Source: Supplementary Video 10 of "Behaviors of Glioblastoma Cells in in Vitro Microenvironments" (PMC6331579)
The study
The authors grow four human glioblastoma cell lines (LN229, SNB19, U87, U251) in hollow micro-chambers moulded in collagen I gel, and compare their shape, proliferation, migration and invasion. The same lines are also filmed on ordinary flat Petri dishes as a traditional 2-D comparison.

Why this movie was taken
It is the flat-dish recording for the U251 line, on Day 1 of culture (seeding is Day 0), one of four such movies, one per line. No drug treatment is mentioned. The cells carry green fluorescent protein (GFP), introduced by lentivirus, so green marks the cells themselves and is not a reporter of a signal. Single panel, fluorescence only. The paper's migration recordings used an inverted fluorescence microscope, one image every 15 min for 12.25 h, at 37 °C and 5% CO2; whether this 60-frame file follows exactly that timing is not stated. No clock or scale bar is visible in the frames supplied.

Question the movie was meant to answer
How do individual U251 cells move, and what shapes do they take, on a flat dish?

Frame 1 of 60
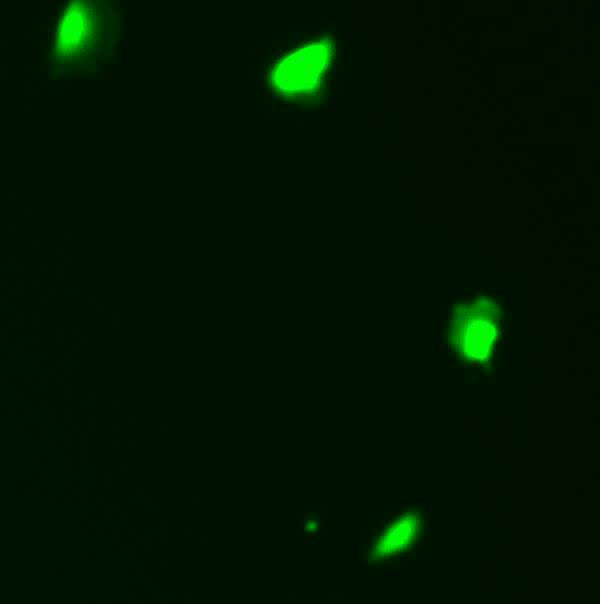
These are isolated U251 glioblastoma cells, one day after seeding on a flat dish, spread enough to have attached and sparse enough that each must move without steady contact from neighbours. On stiff, flat surfaces such cells generally crawl by mesenchymal migration: Rac- and Arp2/3-driven actin polymerisation pushes out a thin lamellipodium, integrins anchor it to protein adsorbed on the plastic, and myosin II contraction hauls the body forward and peels off the rear. The movie asks how individual cells use that cycle, and what shapes result, when no collagen wall confines them. GFP is only a cell filler, so its brightness reflects cell thickness and expression level, and the thinnest protrusions may go undetected.

The four cells are already at different stages of spreading or polarity. One carries a dim, scalloped fan on one side of its thick, bright body and a short point on the opposite side, probably a lamellipodium and a tail. The cell at the upper edge has a faint skirt along one flank, another is broad and angular with only a narrow thin margin, and the lowest is a compact spindle. The tiny speck beside the spindle is probably a cell fragment. A single frame shows asymmetry, but not yet direction of travel.

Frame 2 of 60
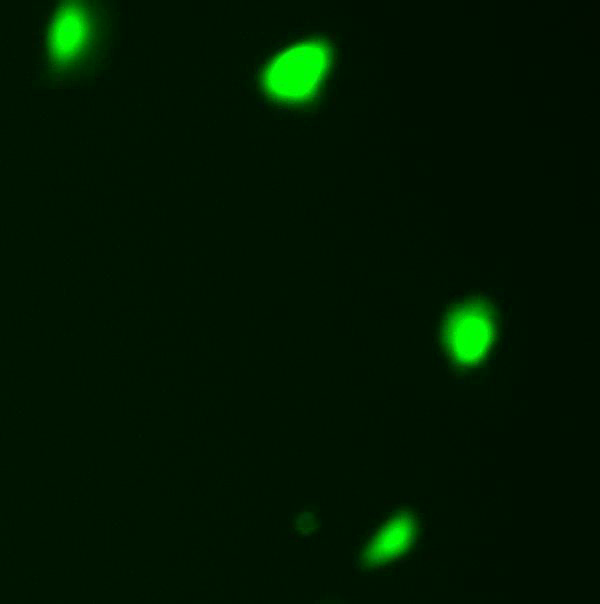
The U251 cells show no clear migration or change of shape over this single interval. All four remain separate and keep their basic forms, including the spindle's long axis and the fan-bearing cell's dimmer side, so none has obviously let go of the dish or reversed its polarity. The fan's scallops and the opposite point are no longer resolved, but this should not be read as lamellipodial collapse or tail retraction: focus has drifted, turning even the tiny fragment into a faint ring and softening every cell margin at once.

The cells and the fragment also shift together in nearly the same direction, which points to movement of the dish or stage rather than coordinated crawling. The fan-bearing cell's bright body shifts slightly more than the others. That could be a small myosin-driven advance of the body, but blur could produce the same displacement, so its direction of travel is still undecided.

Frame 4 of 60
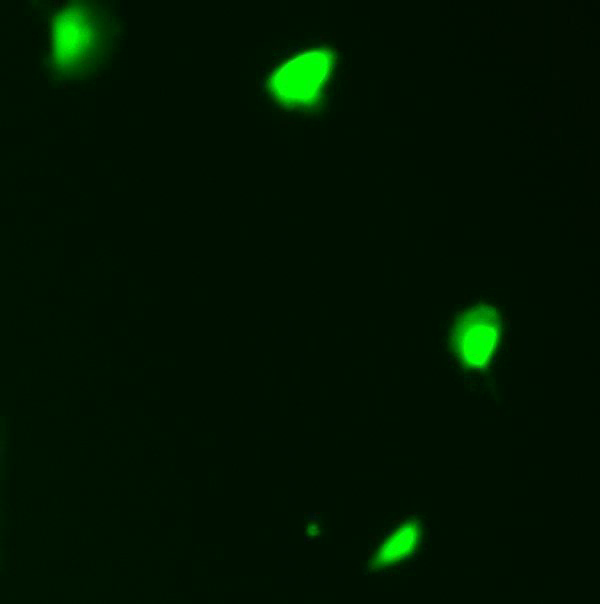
The fan-bearing U251 cell has kept its front-rear polarity but has not measurably crawled. As focus returns, its smooth, dim fan separates clearly from the thick body, and faint threads extend from the opposite end. Most likely the fan is a flattened, actin-driven leading lamella and the threads are a thin tail or retraction fibres, still held by integrin adhesions. The threads may only have become detectable, so they need not be newly formed. The cell shifts with its neighbours and the fragment, so the small body advance considered earlier gains no support.

The upper-edge cell changes most convincingly: its bright body broadens and dims, and its flank away from the skirt straightens, even as the other cells sharpen. It is probably flattening and redistributing its cytoplasm as it respreads, although a local difference in focus could contribute. The spindle and the angular cell mostly regain crisp margins, consistent with stable adhesion.

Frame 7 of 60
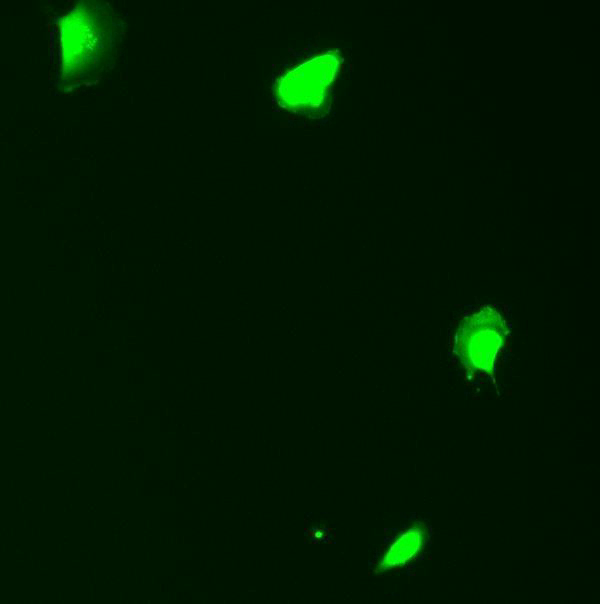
The U251 cells are working their edges harder than they are travelling: once the shared drift with the fragment is discounted, none has clearly crawled. The upper-edge cell extends its lower corner along the dish into a ragged, thin strip, supporting the earlier idea of respreading. Its flank is now straight to slightly concave between two corners, as expected if adhesions hold the corners while contractile actomyosin tensions the edge between them.

The angular cell gains a dim lobe on its lower side that persists and becomes clearer, while the adjoining flank indents. This is probably a new lamella, though sharper focus exaggerates its growth. The fan-bearing cell broadens its fan slightly, with an irregular margin that suggests local protrusion and ruffling. Its rear narrows into a thread and a beaded foot, probably adhesions resisting detachment, which could explain why the body has not advanced. The spindle is unchanged; its softer upper end may sit above the dish.

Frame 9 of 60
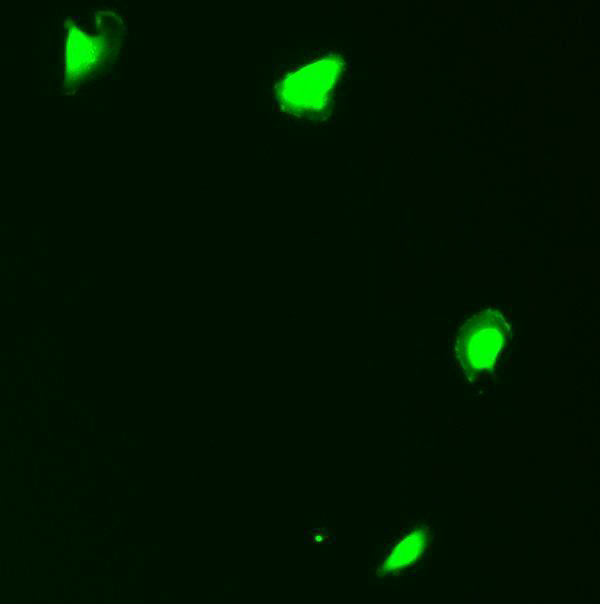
The upper-edge U251 cell is remodelling its protrusions rather than spreading steadily, which corrects my respreading reading. It first broadens a dim lamella around its lower corner, then withdraws it to a narrow point. Its upper border also pulls back into a deep notch, and a thin, bright-edged hook appears beside it by the current frame. Probably contraction is clearing poorly anchored lamella while fresh actin assembly builds a ruffling protrusion; alternatively, the hook could be a leftover lamellar rim.

The fan-bearing cell's rear has two corners that behave differently. The thread on one corner first reaches farther out as a beaded strand, then is almost wholly lost, which fits a retraction fibre thinning and then breaking or being reeled in, though dim remnants may go undetected. The beaded foot on the other corner holds. The small dot just behind the cell was already there before the thread went, so it is not the thread's remnant; it may be a fragment of an older tail. The rear border draws slightly toward the fan, but the front has not clearly advanced.

The angular cell's dim margin spreads along its lower side, strengthening the lamella interpretation. The spindle remains unchanged.

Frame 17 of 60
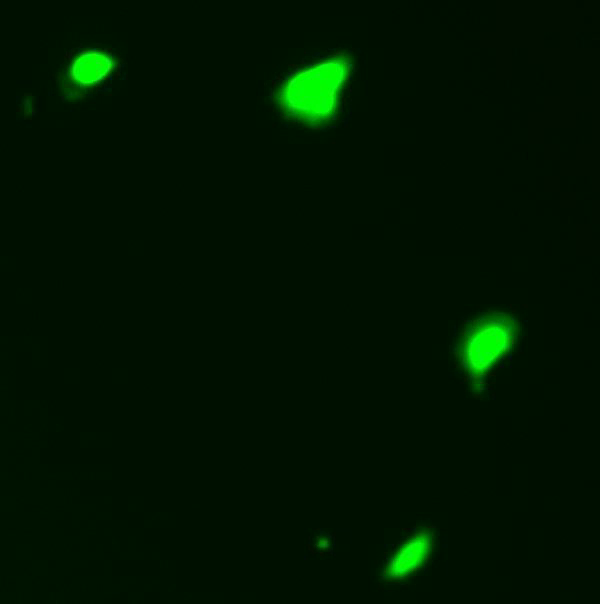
The upper-edge U251 cell abandons its spread shape and becomes compact. Its hook, pointed corner and much of its lamella disappear by the first images after the previous frame, when its visible footprint falls by about a third in one interval, leaving a bright oval body, so the hook was not a durable front. Actomyosin contraction after weak adhesions release probably thickens the body. Faint lobes then come and go at opposite ends, suggesting that it is probing without committing to a direction. Rounding before mitosis is possible, but no division is visible. The faint patch beside the cell is probably floating material, as similar streaks appear briefly elsewhere, rather than a piece it shed.

The fan-bearing cell lets go of half its rear. The corner that carried the thread pulls in immediately, leaving a straight, oblique flank, and the cell tapers to the beaded foot, which becomes its only visible tail. The body edges toward the fan and lengthens into it, while the fan's own edge barely advances. Probably the thread's adhesion failed and the foot's did not.

The angular cell's lower lamella fills with thicker cytoplasm: a bright lobe bulges there, then merges with the body, so it consolidates this protrusion with little outward advance. The spindle stays stable; late blur hides the finest margins.

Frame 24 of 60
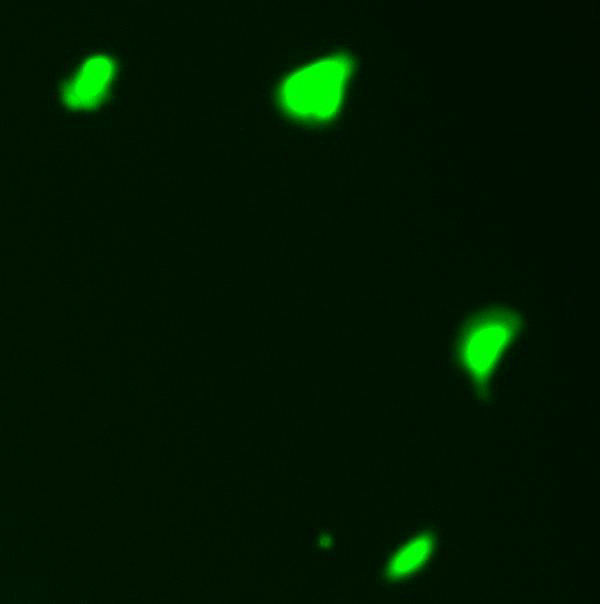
The upper-edge U251 cell ends its compact phase by committing cytoplasm to one side. It stays a small oval at first, lengthens toward its lower side, partly rounds up again, then abruptly pushes out a broad, dim lobe there. By the current frame thick cytoplasm has extended into the lobe, and the opposite border has drawn slightly toward it, so the body's centre shifts more than the fragment's drift explains. This is probably actin-driven protrusion followed by contractile transport of the body; a pressure-driven bleb could also explain the sudden start. Renewed extension without division makes mitotic rounding less likely.

The fan-bearing cell stretches rather than crawls: its fan draws out at one corner while its tail lengthens and thickens, probably because rear adhesions still resist traction. The angular cell fills out its indented flank and a small notch forms on its lower border, suggesting local edge remodelling in place. The spindle remains stable.

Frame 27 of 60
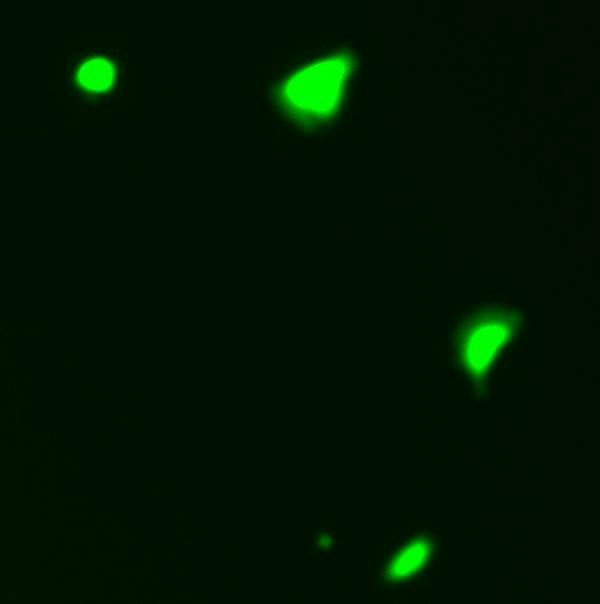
The upper-edge U251 cell loses its new front and rounds up, so my reading that it had committed to one side was premature. The lobe first swings from one lower corner to the middle of that side. Thick cytoplasm then drains back into a small oval, leaving the lobe dim, and by the current frame the lobe is gone and the cell is nearly circular. The body gathers at the end opposite the lobe, cancelling much, though not all, of the earlier advance. Probably the lobe's adhesions were too weak to bear traction, so cortical actomyosin pulled it in. Mitotic rounding becomes possible again, but no division is visible.

The angular cell spreads a dim margin below its notch and toward the neighbouring corner while its thick body draws back slightly, suggesting fresh lamella at an anchored edge. The fan-bearing cell's tail briefly thins to a faint bead beyond the body, then reappears as a weak taper; its rear remains tethered. The spindle barely changes.

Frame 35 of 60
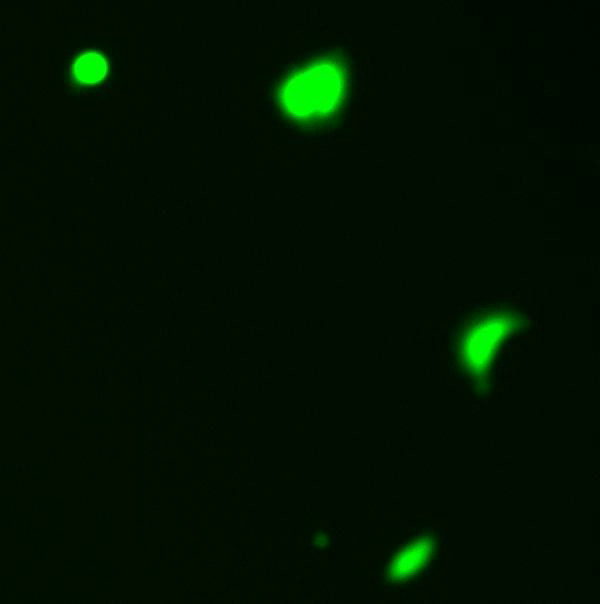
The upper-edge U251 cell stays round but still restless. It briefly becomes oval with a faint lower lobe, then rounds up and jumps away from that side while the fragment holds nearly still. It later flashes out a dim curved lobe on the same side and slips partly back before losing the lobe. Probably cortical tension repeatedly pulls in a weakly anchored protrusion or bleb. This activity weakens, but does not exclude, the mitotic-rounding idea.

The angular cell pulls in its sharp upper corner late in the interval, and its thick body becomes two-lobed. The corner's adhesion has probably released, letting contraction gather cytoplasm inward. The opposing notches could instead hint at a cleavage furrow, but no daughters are visible.

The fan-bearing cell recoils from its tail without losing it. In one image the body draws toward the fan and no tail can be detected; in the next the tail is back, ending at the same spot, so it was probably stretched or drained too thin to see while its foot stayed attached. The body then refills toward the tail only partly, keeping some ground, and out to the fan's drawn-out corner. It becomes a crescent with a concave edge, probably contractile actomyosin strung between two anchored ends. The spindle remains stable.

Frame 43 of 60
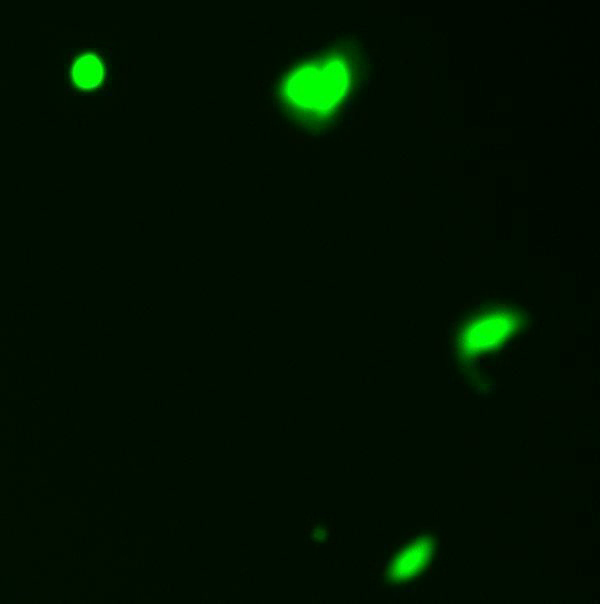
The fan-bearing U251 cell breaks the balance between its anchored ends and shifts its body toward the fan. It keeps its crescent at first, then thick cytoplasm leaves the tail and gathers into an oval directed toward the fan's outer corner. A dim, curved strand now reaches the old foot, which has hardly moved. Contraction has probably drawn the body forward while the rear adhesion holds a thinning tail. The strand is undetected just beforehand, so dimness may have hidden it, as when the cell last recoiled. The fan's edge gains little ground, so this is mainly a shift of the body. One exposure within the interval is blank, so the exact start of the tail's emptying is not recorded.

The angular cell's notches fade, multiply and move, with no daughters, so the furrow I raised earlier is better read as thick lobes being rearranged. Its thin lamella spreads again at the retracted upper corner and along its lower side.

The upper-edge cell stays rounded, flashing a faint lobe below, then one facing the angular cell; neither lasts. The fragment creeps past the stable spindle, so it is an imperfect drift reference.

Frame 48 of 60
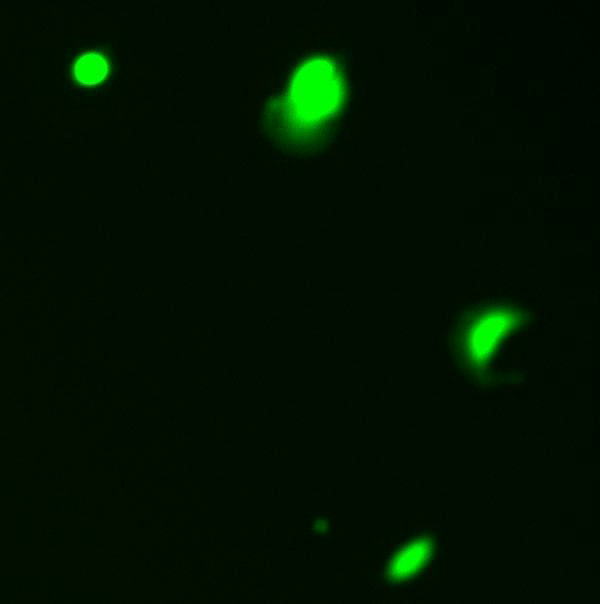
The angular U251 cell repolarizes, replacing its scattered margins with one dominant protrusion. A rounded lamella emerges from its lower side, first with a brighter rim, and quickly broadens into a fan, so the cell covers about a tenth more of the dish while the spindle's area stays constant. The body then narrows into an upright oval, the opposite upper margin withdraws, and the fan widens toward the upper-edge cell while its tip draws back slightly. Most likely actin assembly drives the fan and its raised rim is a ruffle, while contraction clears competing edges. The thick body has hardly followed, so this is polarity with little net travel.

The fan-bearing cell's thick cytoplasm flows back toward its tail and restores the crescent, but its body's centre keeps about half of the forward shift, so the recoil was not wholly undone. A dim lamella widens along its convex side. The tail turns from its old foot into a faint strand running sideways beneath the concave edge, perhaps a new extension or a re-routed tail.

The upper-edge cell again throws out a brief lobe, recoils slightly and stays round without dividing. The spindle remains stable.

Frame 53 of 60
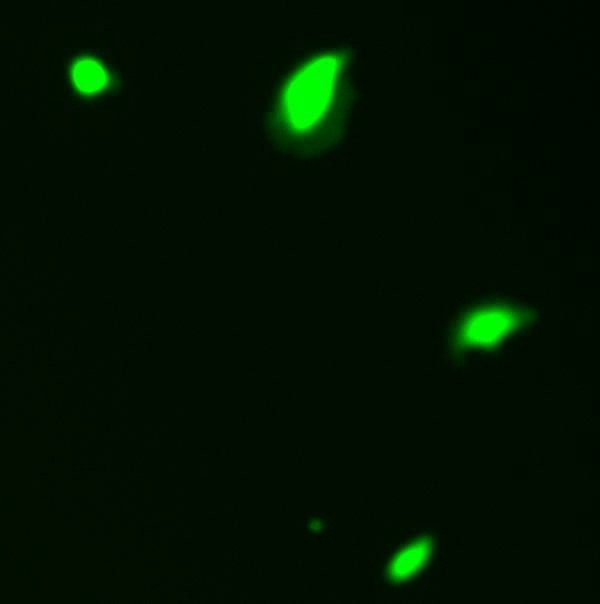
The angular U251 cell turns its new fan into a clearer front-rear axis. A small lobe first appears at its upper corner and then merges with the body, while the fan's bulge toward the upper-edge cell withdraws. Thick cytoplasm then extends toward the fan, drawing the opposite end into a taper and giving the cell a teardrop shape. The fan thins and spreads around the lower end and up the flank, but its leading edge scarcely advances. Probably actin assembly and adhesion maintain the front while contraction tensions the body against an anchored rear. This is elongation rather than crawling: the centre of the thick body moves by only a small fraction of its length.

The fan-bearing cell loses its crescent, repeating its earlier recoils from the tail: the sideways strand fades, then the adjoining arm shortens and thick cytoplasm gathers toward the opposite taper. This time the far edge of the fan also creeps forward a little. Adhesion release at the tail would explain the recoil, but the tail has vanished and returned before, so dim remnants may remain.

The upper-edge cell shifts slightly downward and becomes a little oval, with brief lobes on changing sides and no division. The spindle remains stable.

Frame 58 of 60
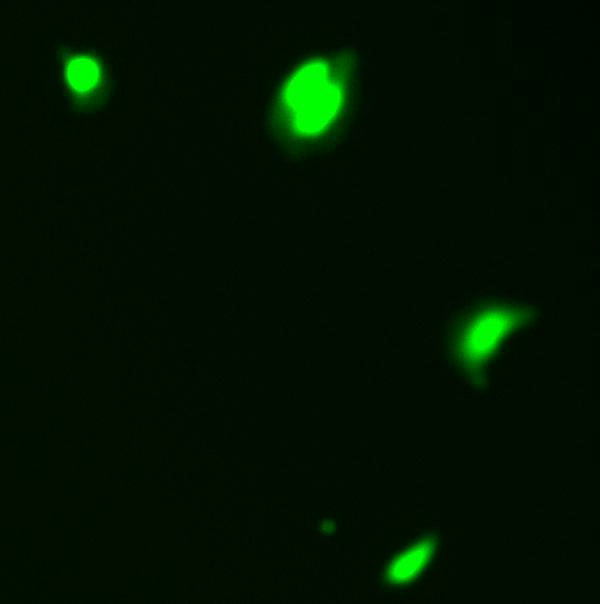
The angular U251 cell does not complete a step forward: it dismantles its teardrop axis. Its rear taper first pushes out a small knob, then thick cytoplasm drains from that corner, leaving a dim patch, and bulges into the flank facing the fan-bearing cell. The body ends short, broad and notched, while the fan's edge hardly advances and its dim margin narrows where the body fills it. Contraction has probably redistributed cytoplasm between anchored margins, with only a slight shift of the body toward the fan.

The fan-bearing cell rebuilds its crescent. A thin, curved strand reappears abruptly from the shortened arm; its tip then stays nearly fixed while cytoplasm fills in behind it. That weakens the adhesion-release reading: the strand may have stayed attached but too thin to detect, or regrown.

The upper-edge cell begins to respread. It holds a dim lower lobe longer than its recent brief ones, and its visible area grows by about a third, three times the small rise seen in the stable spindle. Its body still rounds and edges away from the lobe, so the new lamella probably bears little traction yet. The spindle briefly shortens, then re-extends its upper end, staying in place.

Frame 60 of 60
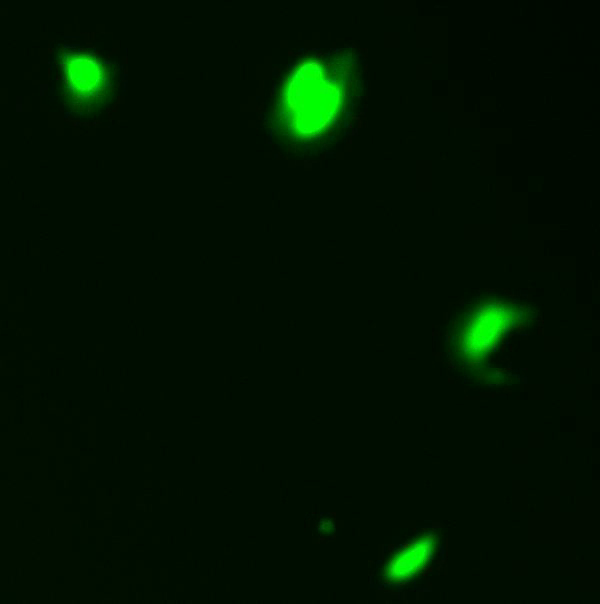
The fan-bearing U251 cell redirects its arm nearest the spindle, repeating the turn it made around frames 46 to 48. The blunt stub dims as a very faint strand appears sideways beneath the concave edge, and then the strand brightens near its end. The cell is probably extending a thin process and feeding cytoplasm into it, although the strand could be an older tether refilling; its return along the same path favours a retained attachment. The opposite arm loses thick cytoplasm but its tip hardly shifts, so adhesion there probably still holds.

The upper-edge cell continues to respread: it keeps its dim skirt, gains a sharper corner opposite it, and covers nearly a fifth more dish than two frames ago, about twice its area at frame 43. It had stayed mostly rounded since about frame 27 without dividing; if frames are 15 min apart, that is too long for ordinary mitosis. The angular cell's notch deepens slightly while its thin margins stay in place, and the spindle is stable. The movie therefore ends with cells that repeatedly changed shape and polarity but travelled little, and no division was visible.

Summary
Four isolated U251 cells use attached, probably actomyosin-driven shape change, but convert little of it into travel. Probably actin assembly pushes out thin lamellae, adhesions hold some edges and contraction redistributes thick cytoplasm between them; GFP shows only the resulting shapes. Times are frame numbers: the interval is unconfirmed, 60 frames do not match 12.25 h at 15 min, and frame 40 is blank.

The upper-edge cell stays spread until frame 9, loses much of its lamella in the next image, extends a broad lobe by frame 24 and is round by frame 27. It then throws out brief lobes and starts to respread from about frame 56. The angular cell gradually spreads, covering at least a third more of the dish by the end than at frame 17 while the spindle's area changes by less than a tenth; it builds a dominant fan by frame 48, elongates by frame 53 and loses that axis by frame 58. The fan-bearing cell loses one rear corner at frame 10, becomes a crescent by frame 35, and recoils from its remaining tail at frames 29, 42 and 52, each time regaining it. The spindle barely changes. No cell visibly divides.

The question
The movie answers this partly. It clearly shows varied, changing shapes: fan with tail (frame 7), round (27, 48), teardrop (53), crescent (35, 48) and stable spindle (1 to 60). Individual cells extend, retract and repolarize, and polarity often reverses before a step is completed (24 to 27, 53 to 58).

Net movement is small but not absent. The fan-bearing cell creeps toward its original fan side: its front edge advances by roughly a fifth of the cell's full length and its body by about a quarter, in small steps that follow the recoils. The upper-edge cell ends farther from its starting border, mostly through its collapse after frame 9. The stable spindle and the angular cell's outline agree as drift references until about frame 46; the fragment does not. Focus varies, and the upper-edge cell starts cropped. In other work U251 motility on collagen-coated gels peaked near 100 kPa and was lower at 200 kPa (PMC5458120), so a much stiffer dish may not favour travel. Four cells without a clock or scale cannot give speed or typical U251 behaviour.

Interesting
First, the upper-edge cell stays mostly round yet active from about frame 27 to 55. In the paper's LN229 dish movie, cells that round for division are smooth spheres and cleave within about two frames, whereas this cell keeps making lobes for nearly 30 and then respreads; ordinary mitosis is unlikely, though the two intervals may differ. Partial loss of adhesion alone can trigger ROCK-dependent rounding, as in HeLa cells (PMC10165398). It could also be stressed or arrested. Film histone and actin markers with a death dye, then test ROCK or Arp2/3 inhibitors: ROCK inhibition should suppress rounding and blebs, whereas Arp2/3 inhibition should suppress lamellipodia but may add blebs, as in MCF10A cells (PMC4072770).

Second, the fan-bearing cell repeatedly empties and refills its tail (29, 42, 52), and its body keeps some ground after each recoil, like a ratchet. Long-lived adhesions may preserve tracks for re-extension, including the sideways strand of frames 46 to 50 and 59 to 60. I am moderately sure of the refilling and the stepwise gain, less sure that dim strands persist. Image membrane and paxillin, measure traction, and cut a strand by laser.

Third, the spindle stays nearly unchanged while neighbours remodel. It could be a stable adhesive state, a quiescent cell or an unhealthy one. The contrast is clear, but rests on one cell. Track many cells for longer with viability and cell-cycle reporters, and replate sorted spindles to see whether the state persists.

